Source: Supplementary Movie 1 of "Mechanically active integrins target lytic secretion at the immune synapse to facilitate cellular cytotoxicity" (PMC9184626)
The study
The authors use micropatterned surfaces, molecular tension sensors and killing assays to ask what sets where mouse cytotoxic T lymphocytes (CTLs) release lytic granules at the immune synapse, and whether the T cell receptor and the integrin LFA-1 take part.

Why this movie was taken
It is a control for the micropatterning method. Primary OT-1 CTLs, whose receptor recognises an ovalbumin peptide on H-2Kb (pMHC), are loaded with the calcium dye Fura-2 and placed on glass stamped with fluorescent streptavidin spots (the white/grey dots) left empty, without pMHC or ICAM-1 (the LFA-1 ligand). The coating between spots is not stated for this movie. A companion movie uses spots loaded with both ligands. Fura-2 ratio is in pseudocolour: cold colours, low intracellular calcium; warm colours, high. Single panel; 22 frames, about 20 s apart, clock 2:40 to 9:40 (HH:MM:SS). Scale bar stated as 10 µm; spots are described as 2 µm wide and 10 µm apart, but the bar looks longer than the spot spacing, so scale is uncertain.

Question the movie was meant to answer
What does intracellular calcium do in CTLs on this surface over time, and does it bear any relation to the spots?

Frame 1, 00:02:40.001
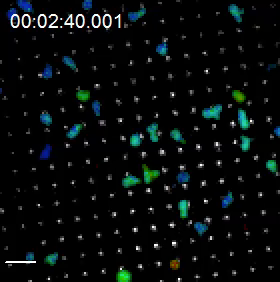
These are primed OT-1 killer cells whose T cell receptors have nothing to recognise in the spots, since the streptavidin carries neither pMHC nor ICAM-1. In CTLs generally, receptor engagement by pMHC activates ZAP-70 and PLCγ1. The IP3 produced empties the ER calcium store, and STIM1 then opens Orai1 channels, giving a sustained calcium rise that granule release requires. LFA-1 binding ICAM-1 strengthens adhesion and helps organise the synapse. Fura-2 reports the calcium step, so this control asks whether the stamped protein or the surface itself can trigger it.

At 2:40 most of the roughly thirty cells have low to low-intermediate calcium, as expected without receptor signalling. A few sit higher, including a three-pointed cell near the centre and several rounder ones; a small round cell near the bottom has the warmest ratio and may be damaged. Cells with high and low calcium both lie beside or between spots, so calcium shows no obvious link to spot contact. Many cells are elongated or lobed rather than spherical, suggesting they are polarised and perhaps crawling, probably held by the unstated coating between spots. Earlier contact was not filmed, so the higher cells could be settling from an initial transient, fluctuating spontaneously, or responding to the background surface.

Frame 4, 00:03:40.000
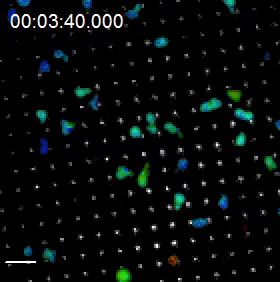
The CTLs are moving and reshaping, with no population-wide calcium rise, so movement here proceeds without an activation-type signal. Most cells shift the same way past the fixed spots, as does the small round warm-ratio cell, so medium flow or drift probably contributes. Crawling is likely too: the three-pointed cell narrows into a spindle and moves against that trend, its thin end trailing, and another cell keeps a tail behind it as it advances. Such a polarised form, probably driven by actin at the front and myosin contraction at the rear, supports the earlier guess of motility.

Calcium changes are individual and modest. One higher cell at upper left falls to a low-intermediate level while a neighbour rises slightly, which fits unsynchronised fluctuations. A low-calcium cell in the lower right stretches between two spots and stays low, weakening the idea that streptavidin contact triggers signalling. Warm tips on moving cells may be ratio errors from movement between excitations.

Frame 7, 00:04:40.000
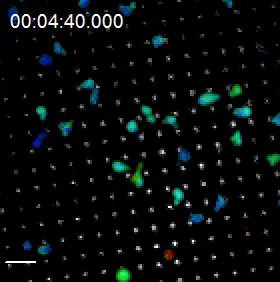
The CTLs keep migrating without an activation-type calcium response, and the clearest calcium changes are falls. The cell at upper right that began warmest of the full-sized cells drops clearly in ratio, and the formerly high cell at upper left drops close to the low group, even as it comes to touch a low-calcium neighbour. That neighbour also stays low, as expected if neither cell presents the ovalbumin peptide. The falls could be spontaneous signals ending or the decline of a rise that began before filming.

The spindle-shaped cell keeps its thin tail while its leading end falls to a lower ratio, leaving a warm patch on one flank. This could be a local calcium difference, but the patch is tiny and at a moving edge, so ratio error is equally plausible. It appeared before that flank reached the nearby spot, so spot contact is an unlikely cause.

The large round, moderately high-calcium cell at the bottom stays put, as do the spots, which rules out stage drift but not flow past a firmly attached cell. In human T cells moving without antigen, raised calcium was found only in slow or arrested cells (PMC5747518). Here, however, a low-calcium cell at the upper left edge also hardly moves, so a calcium stop signal is only a guess.

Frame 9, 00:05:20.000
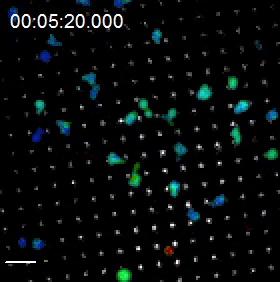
The CTLs are still crawling with low or intermediate calcium, and actin-driven motility is now clearer because one cell reorganises its front. The cell right of centre, which had one broad leading end and a thin tail, extends two lobes. The body then fills one while the other thins. Drift or flow alone would not readily produce this. Competing actin protrusions probably split the front until one dominated, and this happens with no calcium surge.

The two cells that had been warmer keep falling: the upper-left one is now low and the upper-right one intermediate. The spindle cell's warm flank patch shrinks while that flank stays beside a spot, so it is not a growing contact signal; its leading end keeps its lower ratio and its tail stays warmer. The low-calcium cell near the centre rises slightly as it moves onto a spot, but stays low. The large elongated cell at upper right rounds up and overlaps a spot with little ratio change, so spot contact gives no consistent response. The large round cell remains in place with its calcium still moderately high.

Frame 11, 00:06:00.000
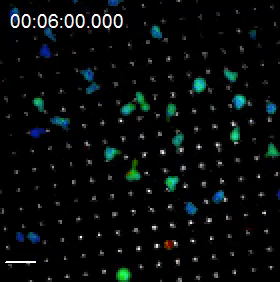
The CTLs keep remodelling their shape independently of one another, and two show small calcium rises well short of an activation-type response. The cell right of centre withdraws its side lobe within 20 s and settles into one body with a thin tail, as expected if one actin-driven front has won. A low-calcium cell at left stretches a lobe outward and stays low. The touching low-calcium pair comes apart, still low, so the contact left no visible signal.

The low-calcium cell near the centre rises to intermediate while it covers a spot position, then holds that level as it moves clear. The cell below it warms with no spot under its body, although one lies close by. Taken alone the first could be a contact response, but the two do not agree, so modest spontaneous calcium release or entry is more likely than a response to streptavidin. The spindle cell's broad end flattens and warms a little, but it now shifts tail-first with the common drift, so calling that end "leading" is no longer secure. The small warm-ratio cell drifts likewise, while the large round cell stays put, its calcium unchanged.

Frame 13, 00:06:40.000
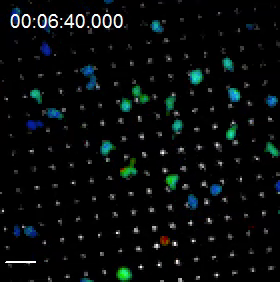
The CTLs go on reshaping with calcium mostly low or intermediate, and movement and calcium again follow separate courses. The cell near the centre that earlier rose to intermediate now trails a thin tail and advances about twice as far as its typical neighbour, its ratio nearly steady, so crawling probably adds to the common drift. The triangular cell below it barely shifts yet warms modestly. Its narrow end stays beside a spot, but no spot lies under its body and other cells pass or touch spots without warming, so a spontaneous fluctuation is likelier than spot signalling. The cell at upper right that began with the highest ratio of any full-sized moving cell has settled into the low-intermediate group, so the individual changes run in both directions. At left, an elongated cell shortens and cools slightly.

The spindle cell's broad end splits into two lobes, probably competing protrusions, with a warm rim at the outer tip that could still be ratio error. Near the centre, an elongated cell pinches into two rounded parts beside a spot; it may be one cell bending or two in contact. The separated low-calcium pair touches again and stays low. The large round cell remains in place with its calcium still raised.

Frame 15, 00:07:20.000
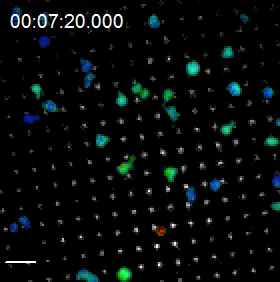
The CTLs keep resolving their shapes and crawling at steady low or intermediate calcium, so motility still runs without an activation-type signal. The shared movement has quickened, from about 0.3 spot spacing per minute at the start to about 0.6. The small round warm-ratio cell speeds up too, so stronger flow is a likely contributor, although faster crawling may add.

The spindle cell draws in one of its two front lobes and becomes a single body with a narrow tail, as expected if one actin protrusion has outcompeted the other. Its body now moves away from the tail, making the broad end the likely front again, and its warm rim shrinks, which argues against a building calcium signal. At right, another cell's body advances sideways to the common drift, its tail trailing, which also supports crawling.

The thin-tailed cell elongates and closes on the trailing tail of the cell ahead, with no calcium rise in either. The triangular cell stays moderately high; its narrow end leaves one spot as its body covers the position of another, so this does not test whether contact matters. New cells entering at the edges are low to intermediate, and the large round cell remains in place and unchanged.

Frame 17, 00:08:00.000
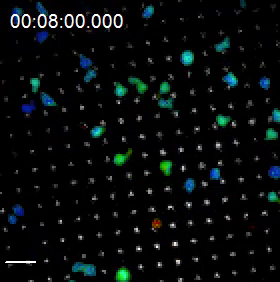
The CTLs keep changing shape without an activation-type calcium rise. Their rear contraction and front extension seem to cycle cell by cell: one cell in the upper right stretches into a dumbbell, while the cell at right draws in most of its tail at a nearly steady ratio. The thin-tailed cell shortens and broadens across the tail of the cell ahead, and neither clearly warms. The pinched cell near the centre is now one continuous bent body, making a single cell the likelier reading.

The spindle cell rounds its body and thins its tail, and its warm patch disappears as it moves over a spot, further evidence against a contact signal. The low-calcium cell at lower right shortens over a spot and stays low. The triangular cell warms again, across its whole body and not only along one flank. It now covers a spot position, but its rise began with no spot under it, so a slow cell-autonomous change is more likely than spot signalling. The touching low-calcium pair and the anchored round cell are essentially unchanged.

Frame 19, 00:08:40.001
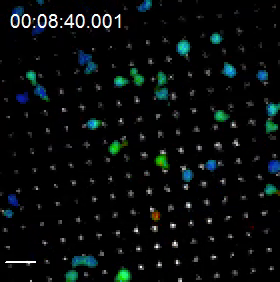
The CTLs keep remodelling at individual rates, and even large shape changes proceed without an activation-type calcium rise. The dumbbell-shaped cell at upper right draws itself into a compact, rounded body while its ratio stays in the low-intermediate range, as expected if cortical actomyosin retracts an extension. The thin-tailed cell also becomes more compact, leaving only a faint speck behind, probably the last of a tail too thin to resolve.

At upper left, an intermediate cell points its narrow end onto a low-calcium neighbour and neither warms, consistent with no antigen being recognised at that contact. The bent cell near the centre narrows at its waist again, so whether it is one cell or two remains open.

The triangular cell keeps travelling with its neighbours while its ratio creeps up through the body, highest along one flank, and this continues as it passes between spot positions. A rise spread over minutes is unlike the fast jump expected of receptor-driven store release. The anchored round cell remains moderately high, and a cell entering beside it is intermediate. Calcium still shows no consistent relation to the spots.

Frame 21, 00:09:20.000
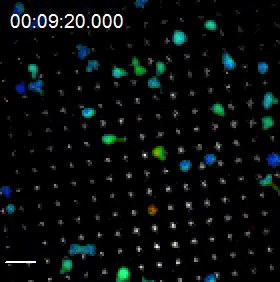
The CTLs keep their polarised, motile state with no population-wide calcium rise, and the clearest event is a rear that lags its body. The spindle cell's tail tip stays beside a spot while the body moves away and the tail stretches. A local adhesion or delayed rear release is probable, although flow could also pull on it. The body does not warm, so the tether triggers no visible calcium signal.

The thin-tailed cell separates from the cell ahead. Its thin trailing process is visible again, supporting the earlier reading of the speck as part of its tail. At right, an entering cell broadens ahead of a long tail.

The triangular cell is now the warmest of the full-sized cells; its rise continues, steepest along one flank. A spot shows at the opposite flank, which argues against spot-triggered calcium. Motion error could exaggerate the flank but would not readily explain a steady rise of the whole cell over minutes. The low-calcium pair separates again, still low. The anchored round cell stays moderately high.

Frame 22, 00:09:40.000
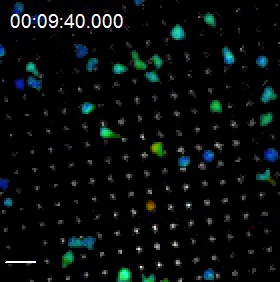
The CTLs end the sequence still reshaping and shifting, with no activation-type calcium rise. The spindle cell's body moves further than its tail tip, which has barely left its spot, so the rear still lags, and the ratio in the body does not rise. The entering cell at right forks its front into two lobes ahead of a shorter tail, probably competing actin protrusions. The thin-tailed cell's process fades again and is probably near the detection limit, so its comings and goings need not mean regrowth.

The triangular cell reaches its highest ratio yet, warmest on the flank opposite a visible spot but raised throughout the cell. Because it has risen gradually while moving with the others, it looks like a slow individual change and not a triggered response. The anchored round cell stays moderately high, slightly below its starting level.

Across the seven minutes, calcium stays individual: cells covering spot positions and cells between them change alike, so streptavidin alone does not visibly trigger the cells. Brief spikes between 20 s frames or before filming could be missed, and responsiveness to antigen must be judged from the companion movie.

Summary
In CTLs, T cell receptor engagement empties the ER calcium store through PLCγ1 and IP3, and STIM1-Orai1 entry then sustains the rise that granule release requires. Here the spots carry no antigen or ICAM-1, and Fura-2 shows most cells staying at low or intermediate calcium from 2:40 to 9:40. The cells still reshape. One splits its front at 5:20 and resolves it by 6:00, another rounds up by 8:40, and the spindle cell stretches a lagging tail at 9:20–9:40, probably through actin protrusion and rear contraction. Most cells also shift the same way, at about 0.3 spot spacing per minute early and 0.7 late, so flow or drift of the cells probably adds to crawling. Calcium changes are individual, slow and in both directions. Two cells that begin warm, at upper left and upper right, fall over about four minutes into the low or low-intermediate group, as does one at lower left. The triangular cell rises from 5:20 to the end, becoming the warmest full-sized cell. A round cell at the bottom stays moderately high and in place. A small warm-ratio cell, possibly damaged, keeps moving with the others.

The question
The movie shows no synchronous, sustained calcium rise: the typical ratio is nearly the same at 2:40 and 9:40, and no full-sized cell jumps to the top of the scale. Nor is calcium visibly related to the spots. Cells covering spot positions have the same ratio, and change it in the same way, as when they lie between spots; the central cell rises over a spot, but the triangular cell begins its rise off one. The companion movie, with pMHC and ICAM-1 in the spots, supplies the positive control: about eight of some twenty followed cells go to or near the top of the scale, most within 20–60 s, and most stay high for minutes. Sampling every 20 s would therefore have caught such responses. Weak or brief spikes could still be missed, contact itself is not imaged, and the missing first minutes leave open whether the early falls are the end of a transient on landing.

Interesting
First, tails can have a warmer ratio than bodies (spindle cell, 3:40 to 6:40 and later; right-edge cell, 9:40). Human T cells crawling on ICAM-1 show calcium oscillations more often at the rear, and a rear-high gradient is reported in eosinophils but not in mouse T cells (PMC3428288). Confidence is low, since thin, dim, moving edges distort ratios, although the spindle's difference lasts through many frames. Simultaneous two-channel imaging with a calcium-insensitive control would test it.

Second, the anchored cell has raised calcium, which could be a stop signal; in human T cells without antigen, raised calcium was found only in slow or arrested cells (PMC5747518). Here, however, another nearly stationary cell at the upper left edge has low calcium, the triangular cell moves with the others while rising, and across cells distance travelled shows no relation to calcium. Raised calcium is therefore neither necessary nor sufficient for staying put on this surface, and shared drift may mask any link. Calcium chelation or optogenetic Orai activation during tracking would test causation.

Third, cells share a direction and speed up together, and even the small round cell travels about three to four spot spacings and accelerates likewise. Passive flow is likely, with crawling added. Flow-guided migration is possible: T cells go upstream on ICAM-1 and downstream on VCAM-1 (PMC10651737), but the flow and the coating between spots are unknown here. Confidence is high for the shared, accelerating movement and low for its cause. Beads, stopped or reversed flow, and actin or LFA-1 inhibition would separate these.

